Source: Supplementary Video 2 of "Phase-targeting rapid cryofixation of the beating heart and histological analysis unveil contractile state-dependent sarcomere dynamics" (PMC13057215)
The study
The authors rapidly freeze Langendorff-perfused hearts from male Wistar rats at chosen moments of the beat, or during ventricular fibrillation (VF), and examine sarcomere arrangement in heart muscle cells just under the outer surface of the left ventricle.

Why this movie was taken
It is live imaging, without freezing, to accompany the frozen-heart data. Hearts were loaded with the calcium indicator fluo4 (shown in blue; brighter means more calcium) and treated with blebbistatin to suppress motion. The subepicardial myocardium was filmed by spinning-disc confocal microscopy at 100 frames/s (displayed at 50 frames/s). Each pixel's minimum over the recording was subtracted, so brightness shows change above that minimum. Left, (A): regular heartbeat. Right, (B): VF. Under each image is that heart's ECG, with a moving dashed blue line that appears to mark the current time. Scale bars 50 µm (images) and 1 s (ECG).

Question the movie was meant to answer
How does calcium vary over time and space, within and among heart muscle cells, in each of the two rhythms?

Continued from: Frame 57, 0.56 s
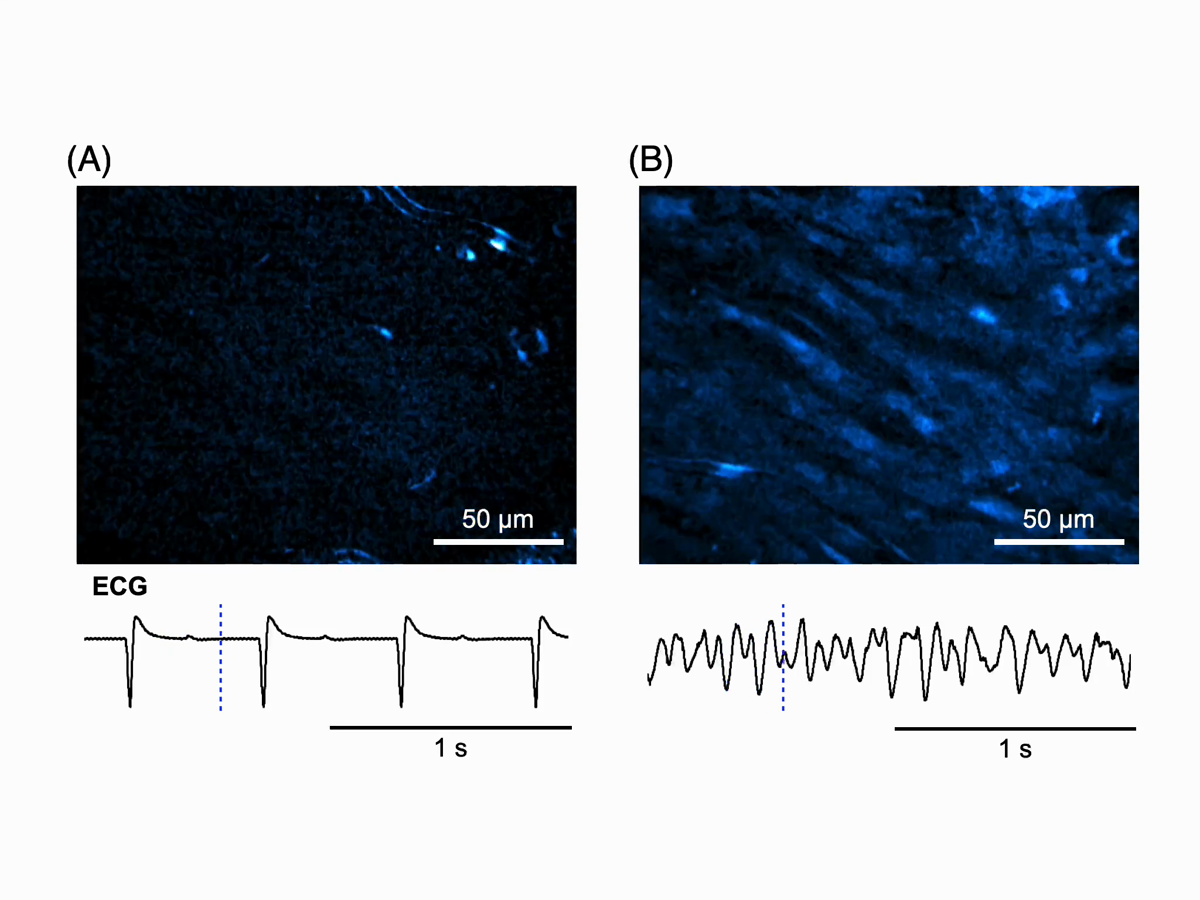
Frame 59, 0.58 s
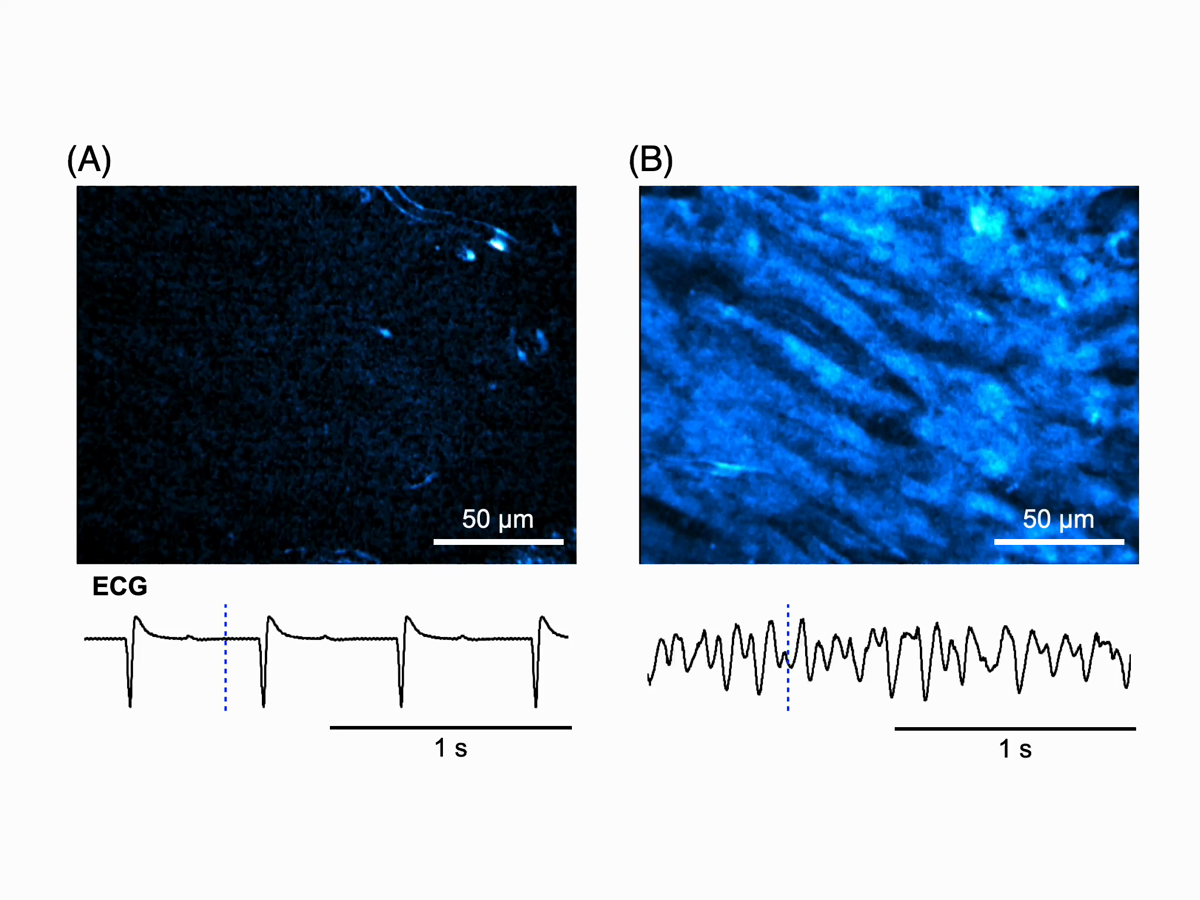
The fibrillating myocytes now release calcium strongly and almost together. Fluo4 jumps from low to high in a single displayed step along whole cell lengths across the whole field. This again fits an action potential crossing the field and triggering ryanodine receptors, too fast to show a clear front. The 0.57 s image repeats that of 0.56 s, so the movie cannot show whether the slight brightening there was the start of this rise.

This upstroke comes about 0.15 s after the strong one near 0.43 s, two activation cycles later, with the very small release near 0.50 s in between. Strong, very small, strong is an alternans-like pattern. The near-failed release would leave the sarcoplasmic reticulum fuller and ryanodine receptors more recovered, and allow fuller clearance first, though the frames cannot separate these. The compact spots that stood out at low calcium now largely match their surroundings, as slowly changing nuclei would. Several spindles stay dim, again suggesting poor loading or non-myocyte spaces.

The regularly beating heart remains in diastole, about 0.16 s before its next QRS.

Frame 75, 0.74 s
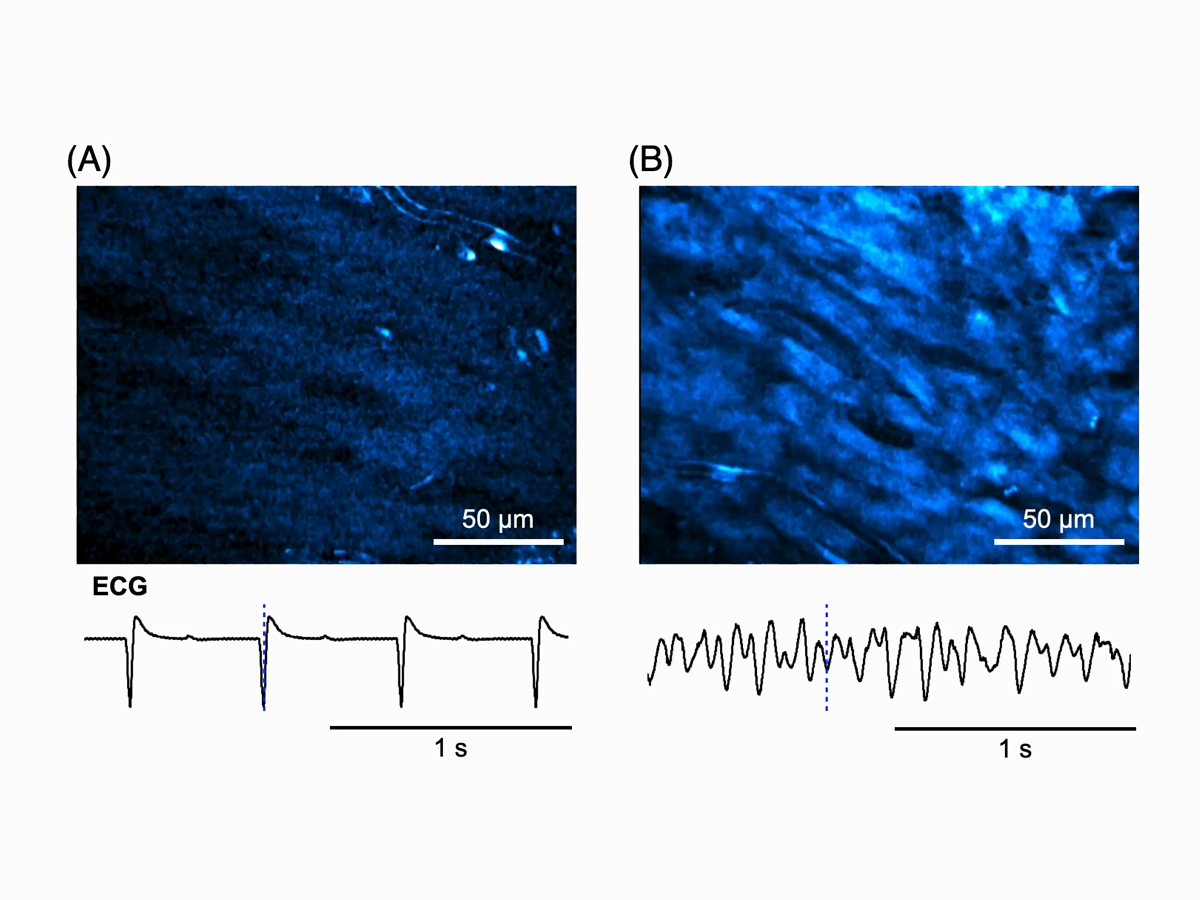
The regularly beating heart starts its second calcium transient, after its myocytes rested at minimum calcium through the rest of diastole. Just after the QRS, fluo4 rises faintly along cell lengths across most of the field, much as in the first beat about 0.55 s earlier, so each ventricular action potential again recruits release throughout the tissue. A few elongated areas lag or stay dim; small differences in release timing or dye loading could explain this.

The fibrillating myocytes meanwhile clear the strong 0.58 s transient, reach low calcium at about 0.70 s, and release again nearly together at 0.71-0.72 s. Between the two, near 0.65 s, the decline pauses with a slight brightening over less than half the field, mostly in the upper-right tissue. This comes one 0.07 s cycle after the strong upstroke, so it could be an activation that released very little calcium, although tissue motion or a focus shift may contribute. The strong releases thus fall on every second activation here, repeating the strong, very small, strong sequence, as in alternans. By 0.74 s calcium is falling unevenly.

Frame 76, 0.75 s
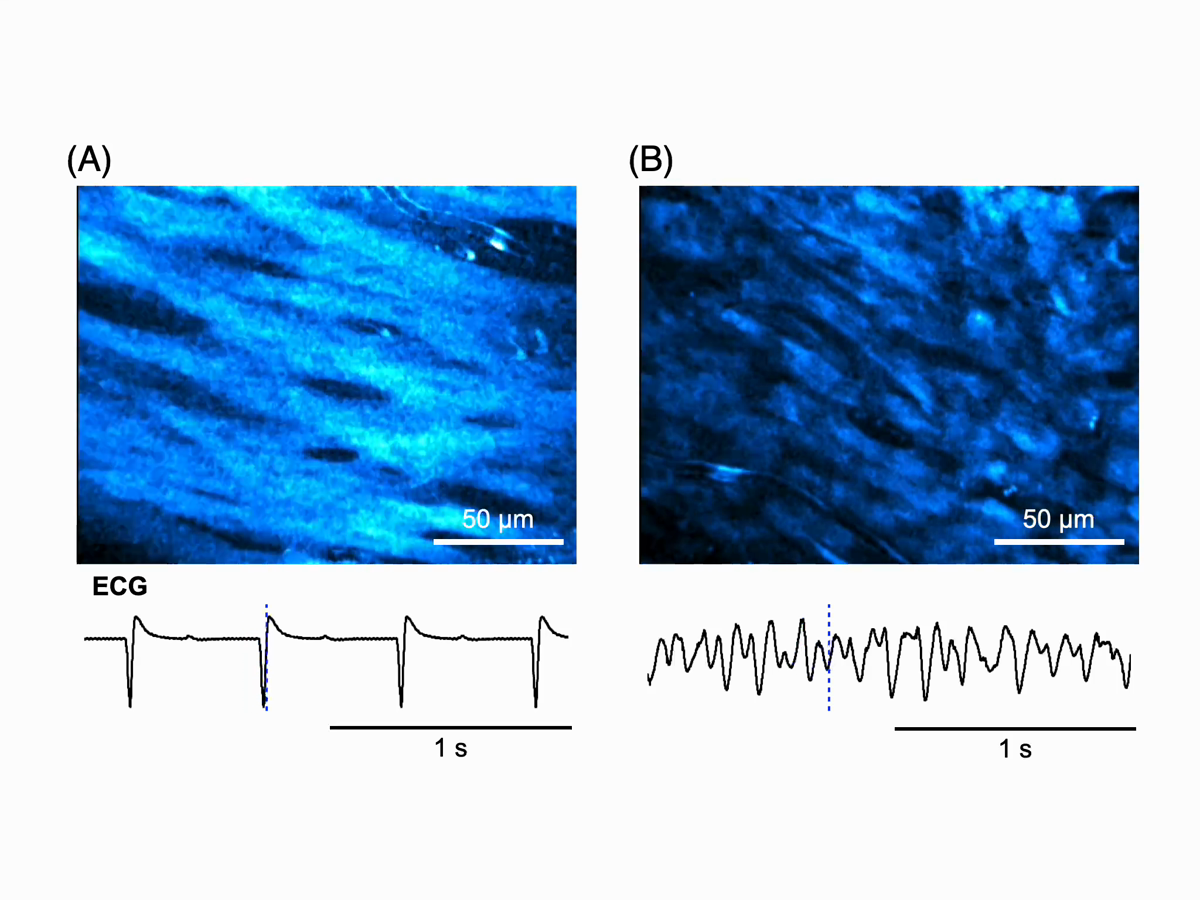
The regularly beating heart now releases calcium throughout its second transient. Fluo4 goes from a faint rise to strong brightness in one 10 ms frame, along whole cell lengths and across neighbouring myocytes, with no visible front. This again fits an action potential crossing the field within a frame and opening ryanodine receptor clusters throughout each cell, repeating the first beat's timing after the QRS.

The areas I said might lag mostly stay dim beside fully activated cells, so poor loading or non-myocyte space is likelier than late release. The central spindle is about 35 µm long, beyond the typical 10-20 µm of a myocyte nucleus, which favours a vessel or gap; the smaller one below it, about 20 µm, could still be a nucleus.

The fibrillating myocytes do the opposite, losing calcium across nearly the whole field at about the same rate as in earlier declines, though upper-right patches remain higher. SERCA probably drives much of this shared fall.

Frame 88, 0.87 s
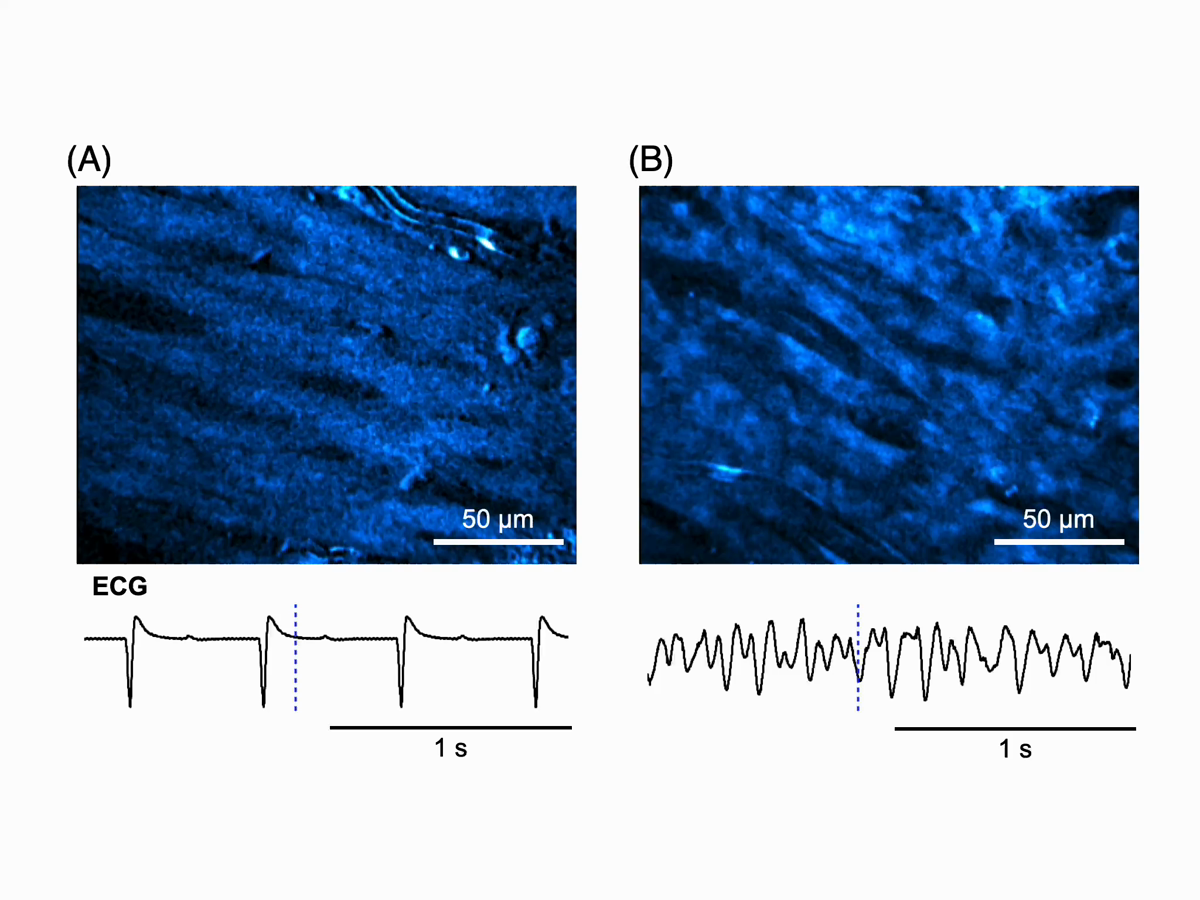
The regularly beating myocytes clear their second shared calcium transient without another release. Fluo4 peaks at about 0.75-0.77 s, then falls smoothly across neighbouring cells, with roughly a third of the rise left at 0.87 s although the T wave is nearly over. SERCA probably does most of this removal. A ring-shaped structure and vessel-like lines sharpen while calcium falls, fitting small residual contraction that lags the calcium peak. The smaller lower spindle now nearly blends into its surroundings; slow nuclear calcium could explain this, but so could fading contrast.

The fibrillating myocytes release calcium twice in this time. Calcium falls until about 0.77 s, rises modestly at 0.78-0.79 s, most in the upper-right tissue, falls by 0.83 s, then rises again at 0.85-0.86 s, mainly in the upper tissue, and is falling at 0.87 s. Both rises follow the previous one by about 0.07 s and both are weaker than those at 0.58 and 0.71 s. This time, though, the strong release is not followed by a near-failure, so the sequence is no longer strict alternation. With the spacing almost constant, the time since the last activation alone cannot set release size. What each earlier release left in the sarcoplasmic reticulum, or how far the ryanodine receptors recovered, could.

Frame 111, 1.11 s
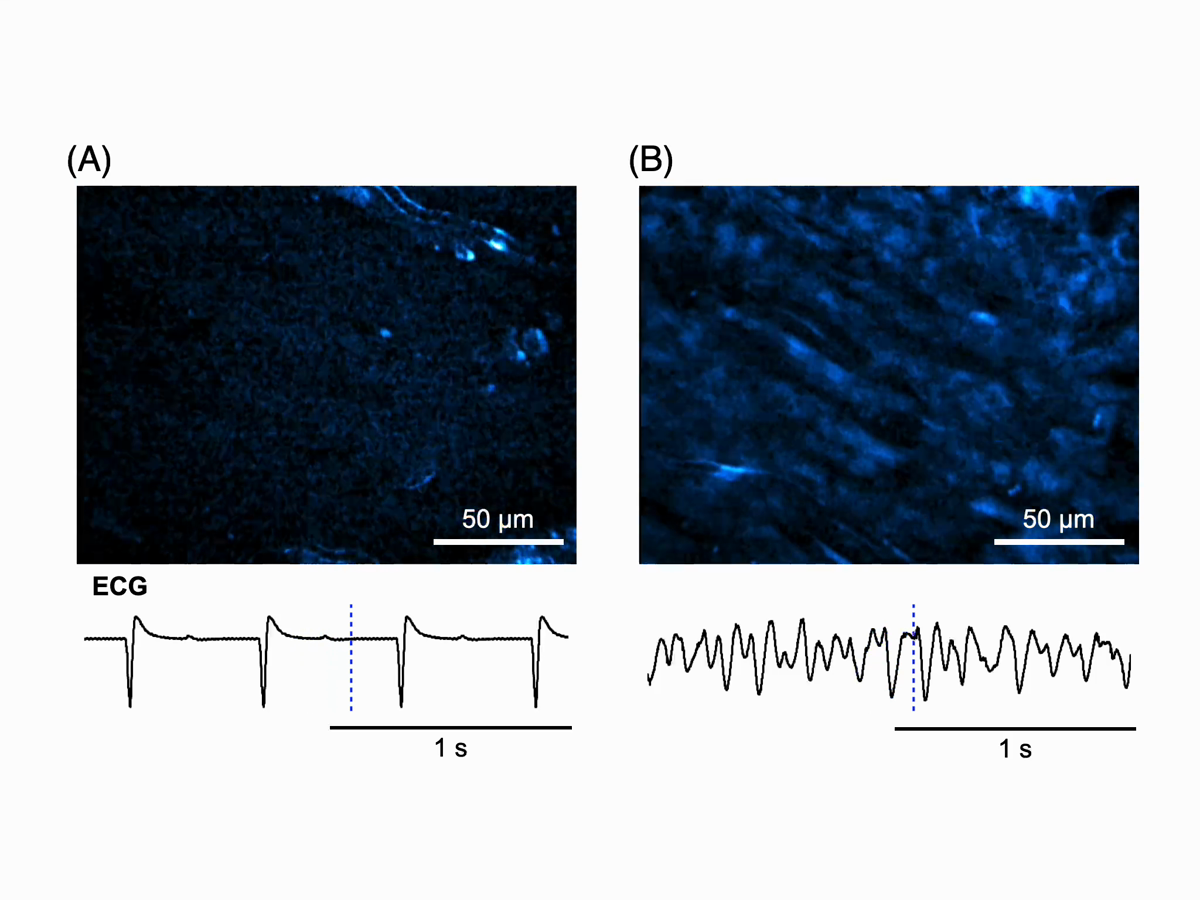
The regularly beating heart completes its second calcium cycle and returns to rest. Fluo4 falls together across the myocytes, nears baseline by about 1.0 s and stays there at 1.11 s, matching the first beat's clearance of roughly a quarter second or slightly more. The small ECG bump recurs near 0.99 s, again without a calcium rise, so it does not mark activation of this ventricular tissue.

The fibrillating myocytes release calcium three more times, about 0.07 s apart, each smaller than the one before. Fluo4 rises strongly at 0.91-0.92 s, falls partly by 0.98 s, rises again along whole cells to a nearly equal level at 1.00 s, and rises weakly at 1.07 s. The second peak is high partly because it starts on calcium left from the first. A run of shrinking releases fits sarcoplasmic reticulum stores being drawn down faster than SERCA refills them, although action potential shape or ryanodine receptor recovery could do the same. Cells then clear together to a low, patchy level at 1.11 s.

At 0.91 s the opposite end of the field from that at 0.22 s leads the rise, which suggests that successive waves do not all arrive from the same direction.

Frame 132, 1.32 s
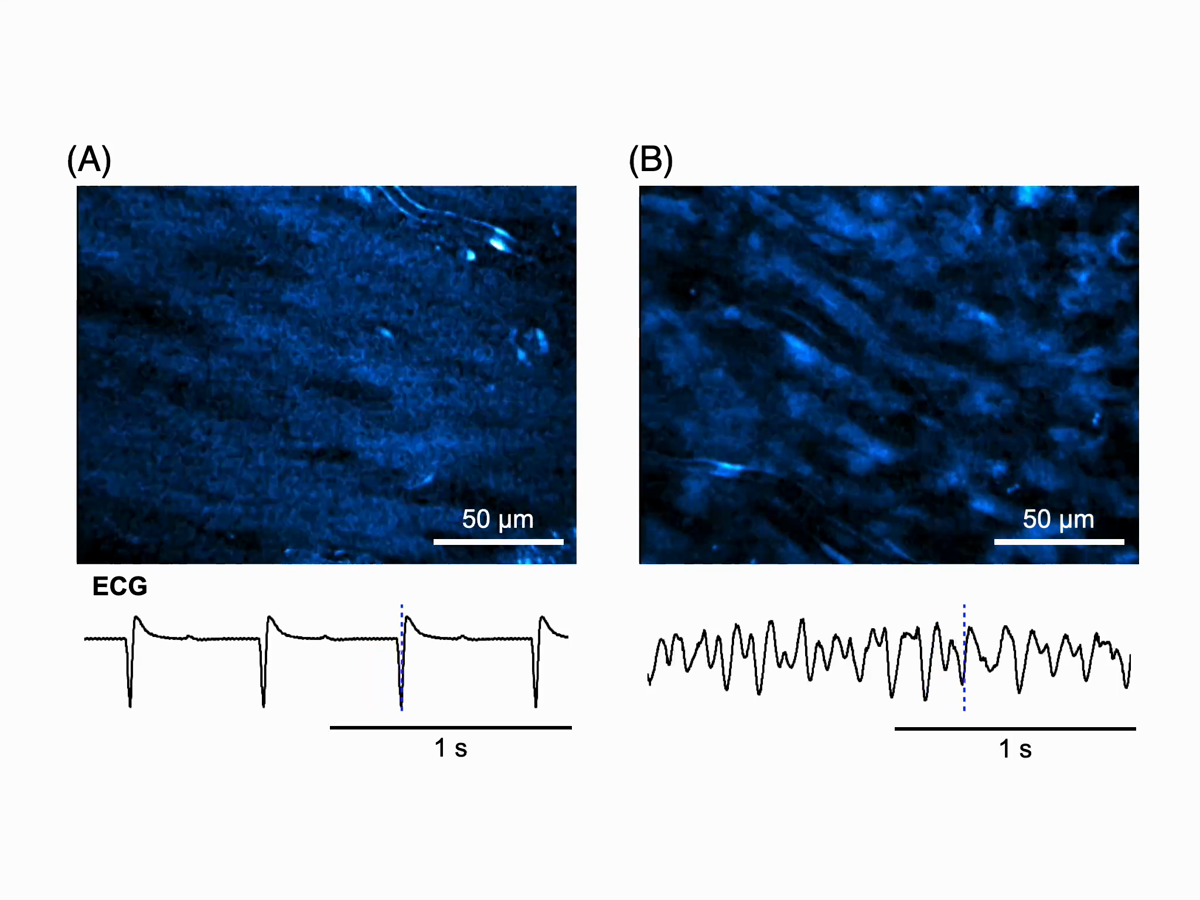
The fibrillating myocytes complete a strong calcium transient, then fire a weaker, shorter one. Fluo4 rises across the whole field at 1.13-1.15 s, stays high to about 1.17 s and then falls, with a slight second rise at 1.20 s, before reaching one of its lowest levels by 1.25 s. That slight rise comes about one activation cycle after the upstroke, so it could be a very small release that prolonged the transient; it is faint enough that motion could contribute. The next release, at 1.26-1.27 s, is moderate, involves nearly the whole field and is mostly cleared by 1.32 s. It again comes about 0.07 s after the preceding rise and follows thorough clearance, yet is little more than half the strong one. A partly depleted sarcoplasmic reticulum or a weaker action potential could explain it.

The regularly beating heart rests until its third QRS, then begins its third transient: by 1.32 s fluo4 rises weakly to moderately along cells across the field, while the same spindles stay dim.

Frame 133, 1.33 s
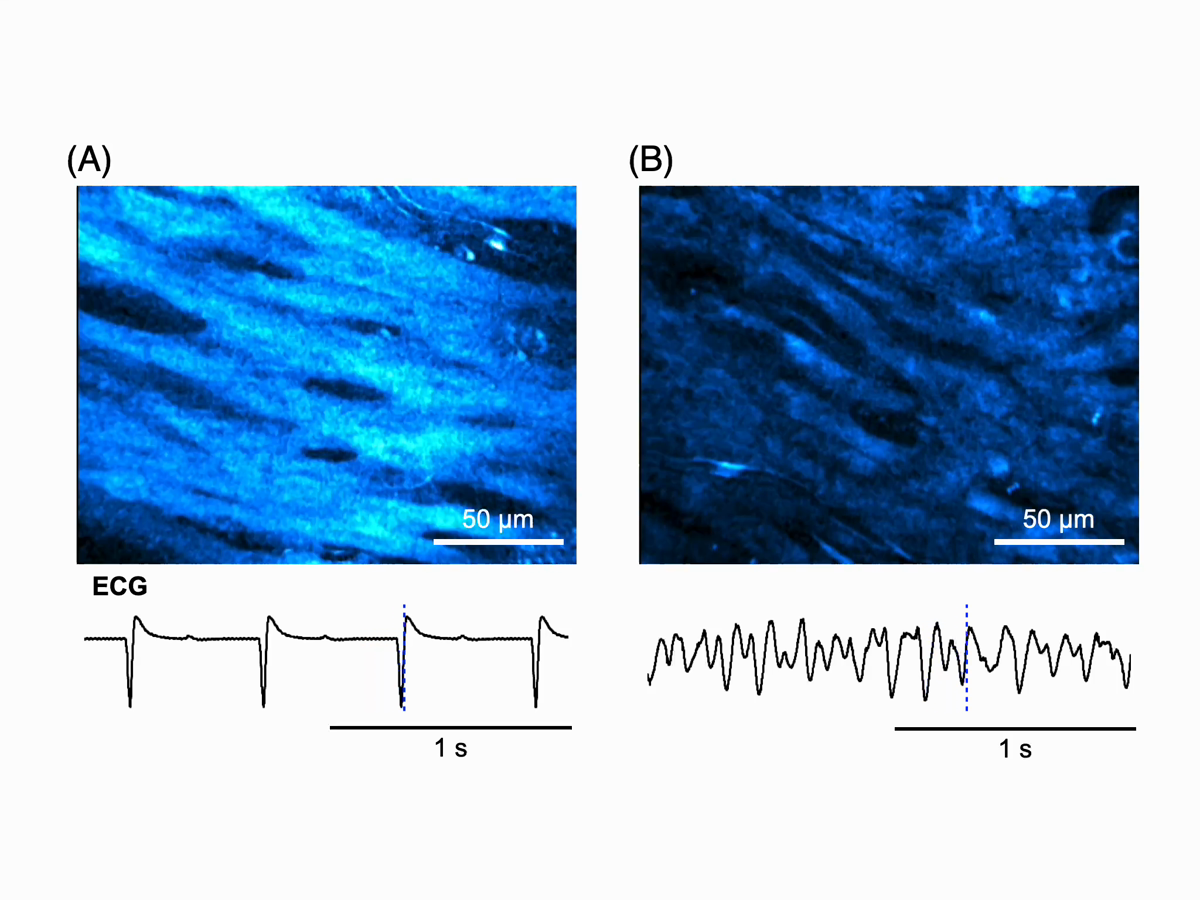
The regularly beating myocytes complete most of the rising phase of their third transient almost together. Fluo4 goes from a weak rise to strong brightness within one 10 ms frame, along whole cells and across neighbours, just after the QRS trough. Three beats with the same timing and no visible front suggest that full rest lets calcium channels, ryanodine receptors and sarcoplasmic reticulum stores recover, so each action potential recruits release throughout the tissue. The same spindles stay dim with sharp edges. The largest, at least 50 µm long, is too big for a nucleus and is more likely a vessel, gap or poorly loaded cell.

The fibrillating myocytes begin another release in the same frame. Calcium rises over most of the field, filling in the darker areas between patches so that neighbouring cells become more alike, and the rise is clearest toward the upper-right tissue. As at 0.22 s, that end seems slightly ahead of the other, as if a wave were arriving from there. The onset comes about 0.07 s after the last one, keeping the same cycle.

